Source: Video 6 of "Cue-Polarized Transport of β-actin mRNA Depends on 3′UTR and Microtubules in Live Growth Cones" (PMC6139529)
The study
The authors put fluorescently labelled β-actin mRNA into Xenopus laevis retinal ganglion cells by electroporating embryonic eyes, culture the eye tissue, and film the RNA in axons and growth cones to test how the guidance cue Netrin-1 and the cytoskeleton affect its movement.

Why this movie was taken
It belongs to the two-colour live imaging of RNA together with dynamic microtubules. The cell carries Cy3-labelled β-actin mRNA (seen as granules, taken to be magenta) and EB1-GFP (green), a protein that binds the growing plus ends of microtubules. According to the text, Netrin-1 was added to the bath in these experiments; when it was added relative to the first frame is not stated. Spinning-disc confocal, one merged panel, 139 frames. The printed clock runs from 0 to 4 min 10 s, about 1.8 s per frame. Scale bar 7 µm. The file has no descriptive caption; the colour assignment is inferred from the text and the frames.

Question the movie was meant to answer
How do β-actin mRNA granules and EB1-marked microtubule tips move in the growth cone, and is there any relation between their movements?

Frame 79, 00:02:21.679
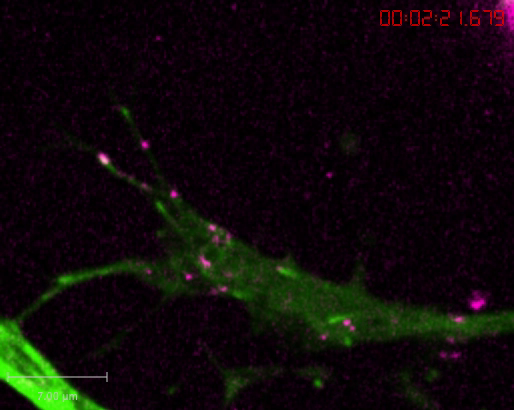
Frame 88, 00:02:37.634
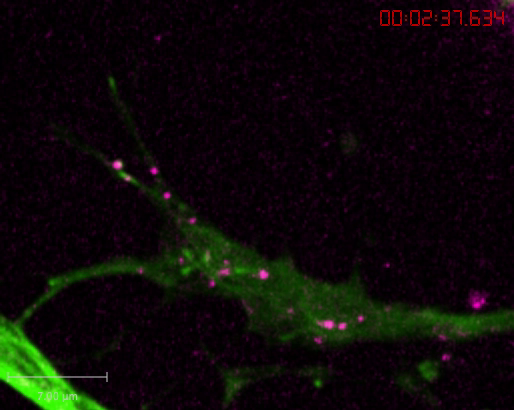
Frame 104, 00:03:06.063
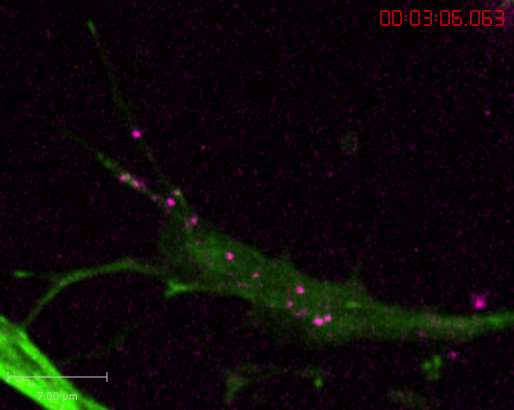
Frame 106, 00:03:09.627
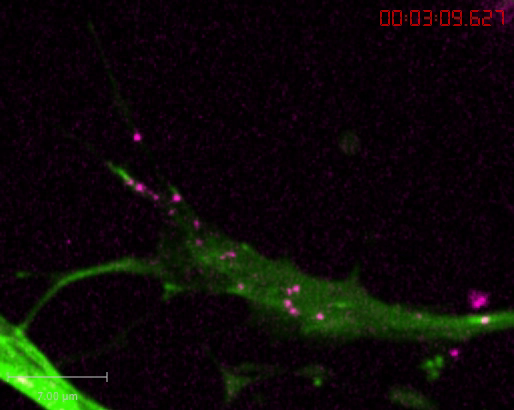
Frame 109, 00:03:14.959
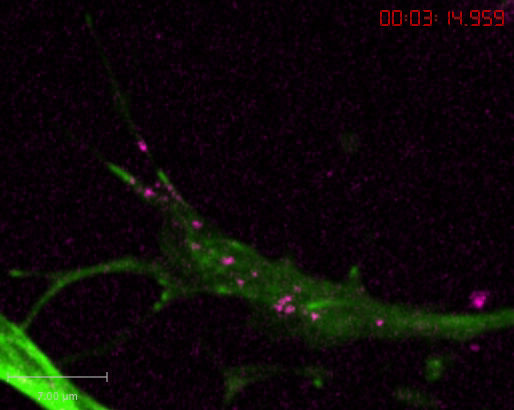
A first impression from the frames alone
Possible lagged coupling: an EB1 plus end enters a process first and β-actin mRNA follows seconds to a minute later. The notes test only moment-by-moment co-movement and find it brief. The frames suggest a different relation. In the long upper process EB1 grows outward through frame 103, and a granule leaps outward around frame 103. In the lower front process EB1 enters around frames 107-111, and RNA overlaps it around frames 127-128. In the rear thin process EB1 is clear at frames 119-120, RNA lies just behind it by 120-123, and a large granule is well inside by 135. Inference: polymerisation lays or renews a track that motors use later, so independent instantaneous motion could hide a delayed dependence. Three cases in one cell could be chance.

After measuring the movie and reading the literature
RNA granules sometimes follow growing microtubule tips
In one nerve growth cone, RNA granules travelled beside or just behind growing microtubule tips in three clear episodes, as the original paper reported, but the proposed rule that a tip enters first and RNA follows up to a minute later did not beat chance.

A growth-cone process is mostly actin; microtubules probe into it and retreat. Does each probing microtubule, seen by its EB1 tip, open a route that β-actin mRNA uses seconds to a minute later?

The decisive tests come first, and they do not support a rule. Across five processes of this one cell, 21 of 30 RNA arrivals followed EB1 within 61 s, against 17 for shifted timing (p=0.087). Fast outward steps landed on ground EB1 had recently crossed in 13 of 14 cases, but 12.3 are expected because EB1 is nearly everywhere (p=0.46). Even full coupling would be detected only half the time in so short a movie, so the idea is neither shown nor refuted. Labelled tubulin and a plus-end block are absent, so cause is untested.

Of the reader's three cases, one has the stated order. In the upper process a granule travelled out beside an EB1 tip in frames 53-67, detached, drifted back at 0.11 µm/s, and jumped from 5.8 to 9.9 µm between 102 and 103, about 64 s after the tip had passed and with the tip now 8 µm away. About 2 µm/s is ten times local microtubule growth and suggests a motor on existing polymer; that is inference. This granule was already inside, so it is not a delayed entry. Its second leap began at frame 110 as it touched a new comet and ended ahead of it, which offers a different trigger. The lower case fails: RNA was there from about frame 50, before the cited EB1. The rear case is mixed: a granule follows 1.0-1.4 µm behind the comet at 120-123, yet another particle runs 2-3.7 µm ahead of it. A fourth process fills with EB1 for over a minute with almost no RNA. The left process shows the clearest tandem, at 116-121.

Movie S5 adds one basal entry just behind a comet, a later comet without RNA, and one granule creeping outward under colchicine without a comet.

The source paper already reports tandem following, citing this movie, with drug data in Fig 5 and 64% overlap with dynamic microtubules in Fig 6. Its statement that granules are never seen to overtake a comet needs a qualification: granules can lie ahead of comets, and comets pass them in two upper and lower examples. Catching up with growing ends and falling off is known for oskar mRNA, and vesicles enter spines on growing microtubules.

Verdict: seconds-scale following is real and reported; the minute-scale rule is unproven. What is left as new is one granule that let go and ran out again.

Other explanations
1. Base rate: EB1 visits these processes so often that shuffled RNA arrivals are preceded by EB1 in 17 of 30 cases, and expected sweep of fast-step destinations is 12.3 of 14. For: p=0.087 and 0.46. Against: a consistent small excess in all four windows. About 0.55 for the minute-scale lag.
2. Ordinary tandem travel, no delay (the paper's account): fits 3 episodes; does not fit the 102-103 leap with EB1 8 µm away. About 0.6 for most 'EB1 first' cases.
3. A new comet, not old lattice, restarts the granule: fits frame 110, where the granule touches the second comet and then runs out; does not fit 102-103 directly, when that comet was about 1 µm short. n=1. About 0.25.
4. Retrograde flow or process movement: explains backward drift and most of the lower case; cannot make 2 µm/s outward leaps. About 0.8 for the backward phases.
5. F-actin transport or filopodial extension: possible for the particle ahead of the rear comet, which carries faint green (weak comet or process tip). About 0.3 for that event.
6. Gain, focus or linking error: gain step precedes the events; streaks in 102 and 110 support single moving granules. About 0.15.

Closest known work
PMC6139529 (source, opened): nearest. RNA trails EB1 comets into filopodia on dynamic microtubules, citing this movie. Differs: no lag test, no account of release and re-run.
PMC5643094 (opened, passages): oskar mRNA/kinesin-1 moves at 0.47 µm/s on microtubules growing at 0.23 µm/s, so complexes 'continually catch up with the growing plus ends and then fall off'. Same growing-track logic; differs in fly oocyte, no filopodia.
PMC5411814 (opened, passages): KIF1A and synaptotagmin-IV travel together along microtubules polymerising into dendritic spines. Same idea; differs in vesicle cargo and compartment.
PMC2585615 (search abstract only): oskar particles move on microtubules in all directions with slight bias.
Left as new: only the release, drift-back and re-run of one granule in one filopodium, and the count of RNA lying ahead of comets.

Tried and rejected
Lagged occupancy cross-correlation: no delayed peak in upper or lower; left weakly asymmetric (p=0.077); rear above the null at +5 frames only, so the measure does find a visible tandem. Gate arrivals: p=0.07-0.20; EB1 in the FOLLOWING 60 s 14 vs 15.9 expected. Fast outward steps: 13 of 14 swept, 12.3 expected, p=0.46; the automatic linking in the crowded lower process was not checked by eye. The one step not swept within 60 s was the upper 110-111 leap (EB1 had passed about 76 s before). This removes 'leaps stay on EB1-crossed ground' as evidence. Power: 0.48 for full coupling at lags of 2-33 frames, 0.18 for half coupling, so the negative results cannot refute the idea. Gates on one process are not independent, so p values are optimistic. Lower case dropped because RNA preceded EB1. Seven searches (titles and abstracts) found no time-lagged EB1/RNA study in growth-cone processes.

